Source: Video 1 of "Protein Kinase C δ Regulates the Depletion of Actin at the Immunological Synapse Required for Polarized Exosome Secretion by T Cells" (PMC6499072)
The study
The authors reduce PKCδ with shRNA in Jurkat cells (a human CD4+ T cell line), let the cells meet antigen-presenting cells, and study the immune synapse (the contact between the two cells), the traffic of multivesicular bodies (MVB) and exosome secretion.

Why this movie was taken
To follow MVB in living cells during synapse formation. Raji B cells, stuck to a fibronectin-coated dish and pulsed with the superantigen SEE, are labelled with the dye CMAC (blue). Jurkat cells express CFP-CD63 (cyan), a reporter for MVB. Upper row: C3, control shRNA clone. Lower row: P5, PKCδ-interfered clone. Left: transmitted light plus CMAC. Right: CMAC plus CFP-CD63. Where drawn, a white arrow marks the synaptic contact and a yellow arrow marks MVB. Widefield time-lapse, 60x objective; the paper's epifluorescence time-lapse images were deconvolved. Each row has its own printed clock: C3 0 to 89 min, P5 0 to 72 min. Played at 2 frames per second. Scale not stated.

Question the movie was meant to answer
Where are the CD63 vesicles in the T cell over time relative to the contact with the Raji cell, and does this differ between the two clones?

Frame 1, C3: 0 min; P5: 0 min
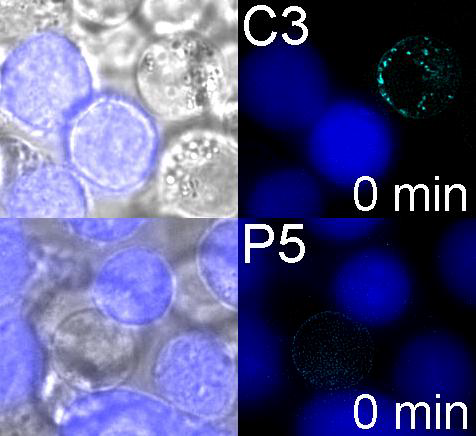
A T cell that recognises superantigen on a B cell builds an immune synapse and polarises its secretory machinery toward it. SEE bridges MHC class II on the Raji cell to the Jurkat T-cell receptor; in other work, the resulting signalling, with diacylglycerol and cortical actin remodelling, draws the centrosome to the contact together with the MVB that converge on it (PMC7177964). MVB that fuse there release their intraluminal vesicles as exosomes. PKCδ is a candidate link between receptor signalling and this traffic, so comparing C3 with P5 asks whether MVB can still reach the synapse when PKCδ is reduced.

Both T cells are still rounded, with no flattened interface. The C3 cell lies beside a CMAC-labelled Raji cell, separated by at most a narrow gap. Its CD63 compartments ring a dark region, probably the nucleus: the brightest puncta line a flank that lies partly toward the Raji cells, while a looser crowd sits with the granules on the opposite side, so the pool is not yet committed to one pole. The P5 cell already appears to touch the Raji cell above it, but CD63 gives only faint, fine speckle and a thin rim. That speckle is about twice as dense at the pole away from this contact as beside it, so the MVB may already lie there out of focus. Low reporter expression or deconvolved noise could also explain the weak signal, so it cannot be attributed to PKCδ loss.

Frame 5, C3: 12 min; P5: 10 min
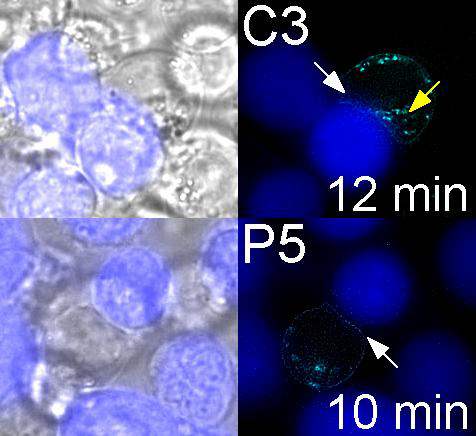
Both T cells now build a synapse, but only the control brings its MVB to it. The C3 cell makes contact through a thin protrusion at about 3 min, and by 6 min it has flattened on the Raji cell and gathered CD63 puncta beside the interface. The diffuse CD63 signal changes sides with them, from the far side at 0 min to the contact side, and the granules seen in transmitted light make the same move. The cell then spreads toward the neighbouring Raji cell, while the MVB group stays near one side of the contact and other puncta remain along the distal cortex. Such rapid regrouping fits microtubule transport with a repositioning centrosome, though cell rotation or deformation could contribute and the centrosome is unlabelled.

The P5 cell flattens against the upper Raji cell by 5 min, so recognition and spreading still work. By the same time its first CD63 vesicles are visible at the opposite pole, where the faint signal was already densest before flattening, and the group brightens there to 10 min. The cluster has therefore probably been at this pole from the start and come into focus, and expression is not simply too low to see MVB. That pole lies near another Raji cell, and 10 min is early, so delay remains possible.

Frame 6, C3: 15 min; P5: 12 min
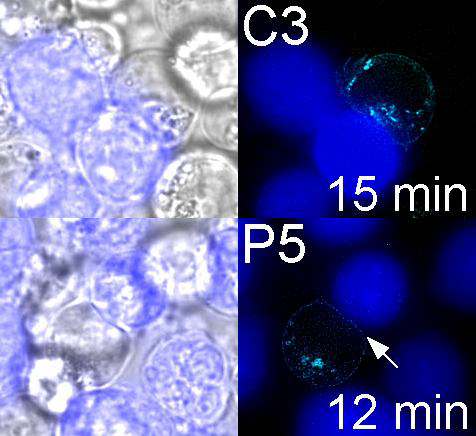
The control T cell concentrates its MVB further at the synapse, while the PKCδ-interfered cell keeps its own away from it. In C3, the CD63 group becomes denser and shifts along the interface, from its edge toward the middle of the contact with the lower Raji cell. The distal cortex loses most of its bright puncta, and others now line the flank facing the second Raji cell. Thin CD63-positive folds also rise there, probably actin-driven ruffles as the T cell explores a second partner. Inward transport could explain this redistribution, but cell rotation or a focus change could contribute, so individual vesicles cannot be traced.

In P5, the flattened contact persists and the CD63 cluster tightens slightly, yet it remains near the opposite pole. The MVB can therefore be grouped, perhaps around an unlabelled centrosome, without being brought to the synapse. This points to a polarisation problem rather than failed adhesion, though a delay is still possible.

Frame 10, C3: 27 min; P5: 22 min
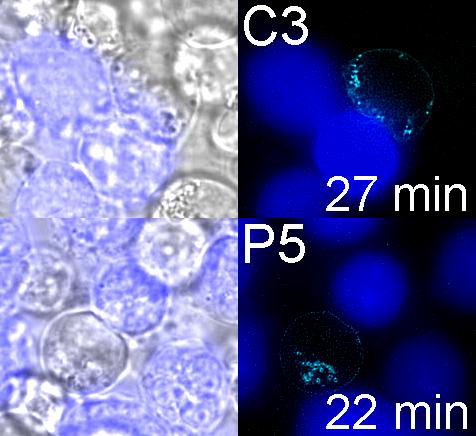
The control T cell keeps its MVB on the side facing the B cells, with its bright vesicles now spread between two partners. In C3, the compact CD63 group at the lower Raji contact gives way at 18 min to a broad bright haze in the same place, which is more likely the group going out of focus than dispersing. By 27 min, puncta line the Raji-facing membrane, densest opposite the second Raji cell, with a smaller group at the lower contact's far edge. The haze beside the lower contact remains, several times stronger than on the distal side, so part of the pool has probably stayed there. The ruffled folds are no longer prominent, while the distal cortex stays sparse. In killer T cells, the centrosome-based secretory apparatus can swing between two targets (PMC2603019). That may be happening here, but cell rotation, focus changes or partial vesicle loss by fusion are also possible.

In P5, the contact persists, although the cell looks rounder, and the MVB remain at the opposite pole about 17 min after flattening. C3 needed only about 3 min, so a brief delay is now less likely. The cluster loosens into ring-like vesicles, consistent with CD63 on MVB limiting membranes, though defocus or deconvolution could contribute.

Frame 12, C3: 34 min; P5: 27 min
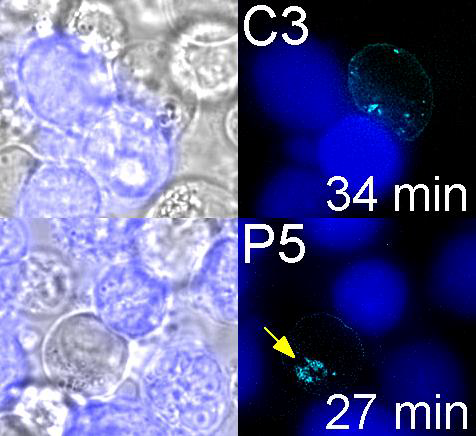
The control T cell again shows a compact MVB group at the synapse, most likely because vesicles that never left this side come back into focus. In C3 at 31 min, bright CD63 puncta are still scattered, with a few ring-like vesicles facing the second Raji cell and others on the distal side. By 34 min that flank has nearly emptied and a bright cluster sits at the lower Raji contact, near the cleft between the two B cells. Regrouping within about 3 min would fit microtubule transport, perhaps with the centrosome swinging back. However, the diffuse CD63 haze beside this contact is about as strong before the cluster appears as after, so a large pool was probably there throughout and a small focus change could reveal it. No fusion is resolved. A small CMAC-containing bleb lies against the lower Raji cell at 31 min, on the side away from the T cell, so this B cell's surface is already unsettled.

In P5, the MVB pack more tightly and shift slightly sideways, yet stay far from the flattened contact about 22 min after it formed. Clustering and local movement therefore persist without polarisation toward the synapse.

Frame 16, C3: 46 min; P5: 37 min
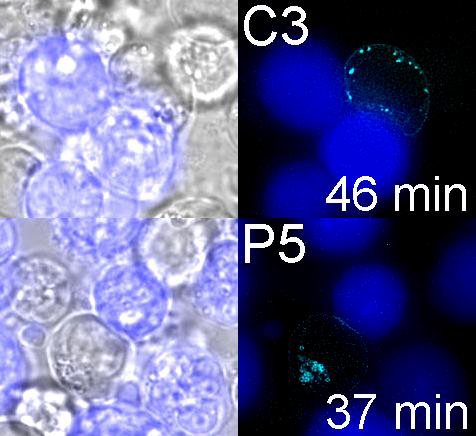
The control T cell loses its compact MVB group from view but keeps a diffuse CD63 pool at the synapse, while the PKCδ-interfered cell still keeps its MVB at the wrong pole. In C3, the CD63 cluster at the lower Raji contact shrinks by 37 min and is largely gone by 40 min, when few bright vesicles are visible anywhere. Puncta then appear along the cortex until, by 46 min, they line both the flank facing the second Raji cell and the distal side. A row of smaller puncta remains along the lower contact, where the T cell curves around its partner, and the haze beside it stays about twice as strong as on the distal side. The simplest reading is that the plane now cuts past the synaptic group and catches cortical vesicles instead. Some MVB may really move outward, and fusion of some at the synapse is possible, but neither is resolved.

In P5, the contact persists about 32 min after flattening. Ring-like CD63 vesicles shift within the cluster and one sits apart along the flank, but none visibly reaches the synapse. The contact membrane itself carries a thin CD63 line, brighter than the rest of the rim; this may be surface CD63 seen edge-on, or a little delivered from MVB, and it shows no vesicles beneath it.

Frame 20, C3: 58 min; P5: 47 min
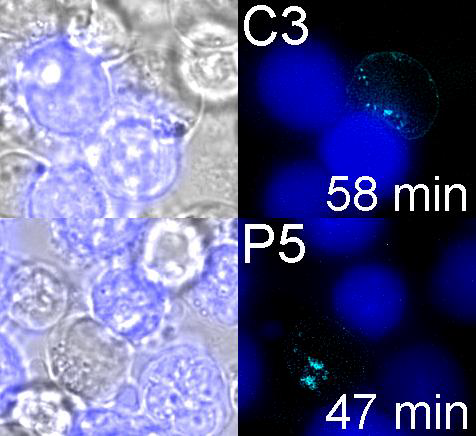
The control T cell shows a bright MVB group at the synapse once more, beside a diffuse CD63 pool that has stayed there all along. In C3, bright CD63 puncta stay along the cortex until 52 min, mostly on the flank facing the second Raji cell, and at 55 min the brightest lie distally. By 58 min the distal cortex has dimmed and a bright group sits against the lower Raji contact. The haze at this contact persists through 46–58 min, two to four times the distal level, so the group's return shows that the earlier loss was not fusion of the whole pool. Renewed centrosome-directed transport could gather the vesicles, but a focus change would mimic so abrupt a switch. The dark granules seen in transmitted light have stayed near that contact's outer edge since the synapse formed and now pack more tightly; they only partly match the CD63 group, so they may include other organelles.

In P5, the MVB split into two dense clumps and a few vesicles lie along the flank. About 42 min after flattening, they still rearrange only locally and none visibly reaches the synapse.

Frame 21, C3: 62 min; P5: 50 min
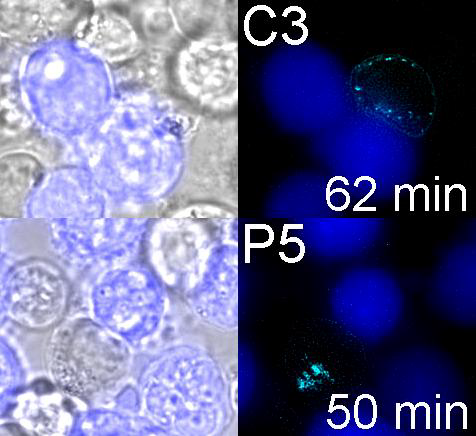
The control T cell no longer shows its MVB in one bright group at the synapse, although some stay there. In C3 at 62 min, the large CD63 spot has given way to a row of small puncta along the lower Raji contact. One bright punctum faces the second Raji cell, and others reappear along the distal cortex. The diffuse CD63 beside the contact falls only slightly and remains several times stronger than on the distal side. Dispersal along microtubules could break up the spot within 4 min, as could fusion of some vesicles at the contact, but no fusion is resolved and part of the group may simply have left the focal plane. What holds is that CD63 stays enriched at this contact while individual bright vesicles come and go.

In P5, the two MVB clumps draw together into one irregular mass, and the separate flank vesicles are no longer clear. About 45 min after flattening, the mass still lies away from the persisting contact, so MVB continue to cluster without reaching the synapse.

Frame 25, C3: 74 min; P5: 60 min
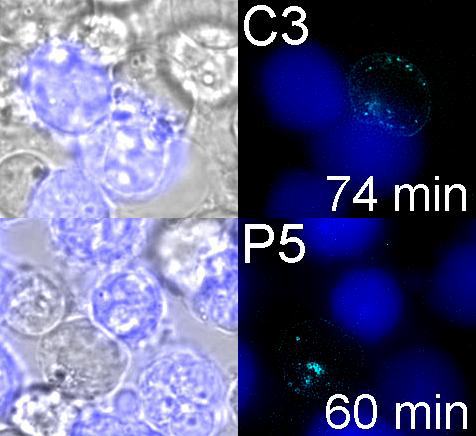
The control T cell keeps some of its MVB at the synapse while others stay on the far cortex, so its polarisation is partial at this stage. In C3, a row of CD63 puncta persists along the lower Raji contact through 68 min. By 71 min it is densest toward the cleft between the two B cells, and by 74 min it has become a diffuse patch with a few sharp puncta. The patch is probably MVB packed just out of focus, although CD63 delivered to the membrane by fusion could add to it. Distal puncta brighten and fade without emptying, which suggests that only part of the pool is drawn in. Its Raji partner meanwhile begins to bleb: rounded, organelle-free lobes show beside it at 65 min, and by 74 min one broad, smooth lobe bulges from its side, as happens when membrane detaches from the cortex.

In P5, the MVB mass loosens and dims by 57 min, then shows a compact core with scattered small vesicles and one isolated punctum on the flank beside an unlabelled neighbour. The cell broadens sideways, leaving the core less strictly polar, but its distance from the contact barely changes. About 55 min after flattening, the MVB still rearrange without visibly reaching the synapse.

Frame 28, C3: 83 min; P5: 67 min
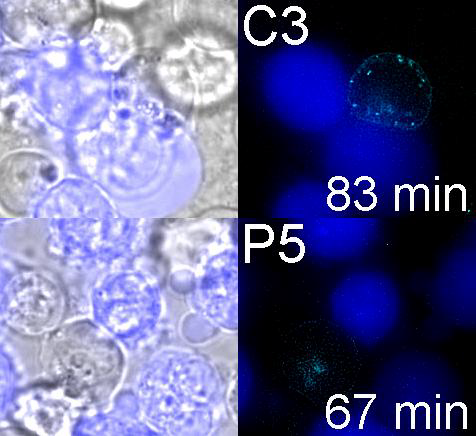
The control T cell keeps some MVB at the synapse but does not gather the whole pool there, while the PKCδ-interfered cell still brings no visible cluster to its contact. In C3, the CD63 patch at the lower Raji contact resolves into several puncta by 80 min, then becomes a haze with sharp puncta along the flattening interface at 83 min. Distal puncta stay bright throughout, supporting partial polarisation. The haze could be MVB out of focus or CD63 delivered to the membrane, but no fusion is resolved.

The bleb on the lower Raji cell persists as a smooth, organelle-poor bulge nearly half a T-cell diameter wide. It contains CMAC at 83 min, more weakly than the cell body, so it is probably filled with cytosol. CMAC appears to be re-imaged only about every fifth time point here, so its apparent absence from the bleb before then does not show late filling. Cell stress, light damage or T-cell attack could cause the bleb. Smooth spheres also appear near Raji cells in P5, so it is not clearly a control-specific effect.

In P5, the MVB mass dims, partly recovers at 65 min, then fades to a dispersed speckle. That reversal favours focus changes over steady secretion, although real loosening may contribute. About 62 min after flattening, its centre remains away from the contact.

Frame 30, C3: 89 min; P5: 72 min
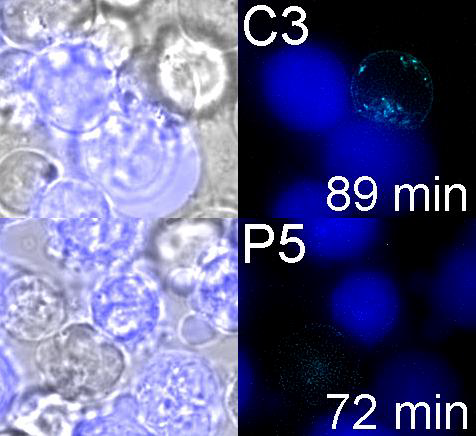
The control T cell ends the movie with its largest visible MVB group at the synapse. In C3, the haze beside the lower Raji contact is still diffuse at 86 min, then resolves by 89 min into a dense cluster of bright vesicles in the same place. This favours MVB lying out of focus over CD63 spread in the plasma membrane, so the abrupt brightening need not mean new transport. Smaller groups persist on the distal cortex and on the flank near the second Raji cell, so polarisation remains partial. The Raji bleb persists with little change in size.

In P5, the cell still touches its Raji partner, but the MVB core fades to speckle by 70 min and does not recover. Defocus, dispersal or bleaching could explain this; secretion cannot be inferred. No cluster has visibly reached the contact about 67 min after flattening. Reduced PKCδ probably impairs MVB polarisation rather than adhesion, although one cell per clone cannot prove it.

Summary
A T cell that recognises superantigen on a B cell flattens against it and, in other work, draws its centrosome and multivesicular bodies (MVB) to this synapse, where fusing MVB release exosomes. The control cell (C3) made contact at about 3 min, and by 6 min had flattened and gathered CD63 vesicles beside the lower Raji cell, as its diffuse CD63 signal moved from the far side to the contact side. That diffuse signal stayed stronger at the contact than distally to the end. Bright vesicles were more changeable: along the membrane facing both Raji cells at 27 min, compact at the lower contact at 34, 58 and 89 min, and mostly cortical at 46 min, with some distal vesicles at the end. Focus changes probably explain many of these switches. The PKCδ-interfered cell (P5) flattened by 5 min and kept its contact. Its MVB cluster, visible from 5 min at a pole where faint signal was already densest at 0 min, rearranged there and faded to speckle by 70–72 min. No fusion was resolved.

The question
The movie answers this partly. In C3, CD63 vesicles reach the synapse within minutes, and part of the pool remains there, although some stay distal or face the second Raji cell. In P5, the visible cluster stays away from the flattened upper contact from 5 to 67 min, its centre roughly 0.3–0.6 of a cell radius behind the cell centre. The clones therefore differ, consistent with PKCδ supporting MVB polarisation rather than adhesion; in other work, re-expressing PKCδ restored polarisation in such clones (PMC11527432). But there is one cell per clone, the MVB are often out of focus, and the P5 cluster lies toward another Raji cell, so a second, unresolved contact could be attracting it. Exosome secretion is not shown.

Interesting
First, P5 keeps its MVB clustered at the pole where they began. Gathering around a centrosome may need less PKCδ than freeing that centrosome; one model has dense actin holding it away from the synapse until PKCδ acts (PMC7890359). The clustering is clear, but its cause is a guess; imaging centrosome, surrounding actin and MVB together in P5, with and without restored PKCδ, would test it.

Second, C3 keeps a steady diffuse CD63 pool at the contact while its sharp vesicles come and go there, at the second Raji cell and distally. The secretory apparatus of killer T cells can swing between two targets (PMC2603019), but an out-of-focus pool would look similar, and I favour focus for most of the abrupt changes. Three-dimensional imaging of T cells with one or two partners, adding a pH-sensitive CD63 reporter for fusion, would separate transport, focus and secretion.

Third, the Raji cell contacting C3 forms a large, smooth bleb, with lobes from 65 min and one broad bulge by 74 min; it contains CMAC when that dye is next imaged at 83 min. A smaller bleb had already appeared beside it at 31 min. T-cell attack, stress and light damage are all possible. Death dyes, with no-SEE, no-T-cell and low-light controls, would distinguish them.

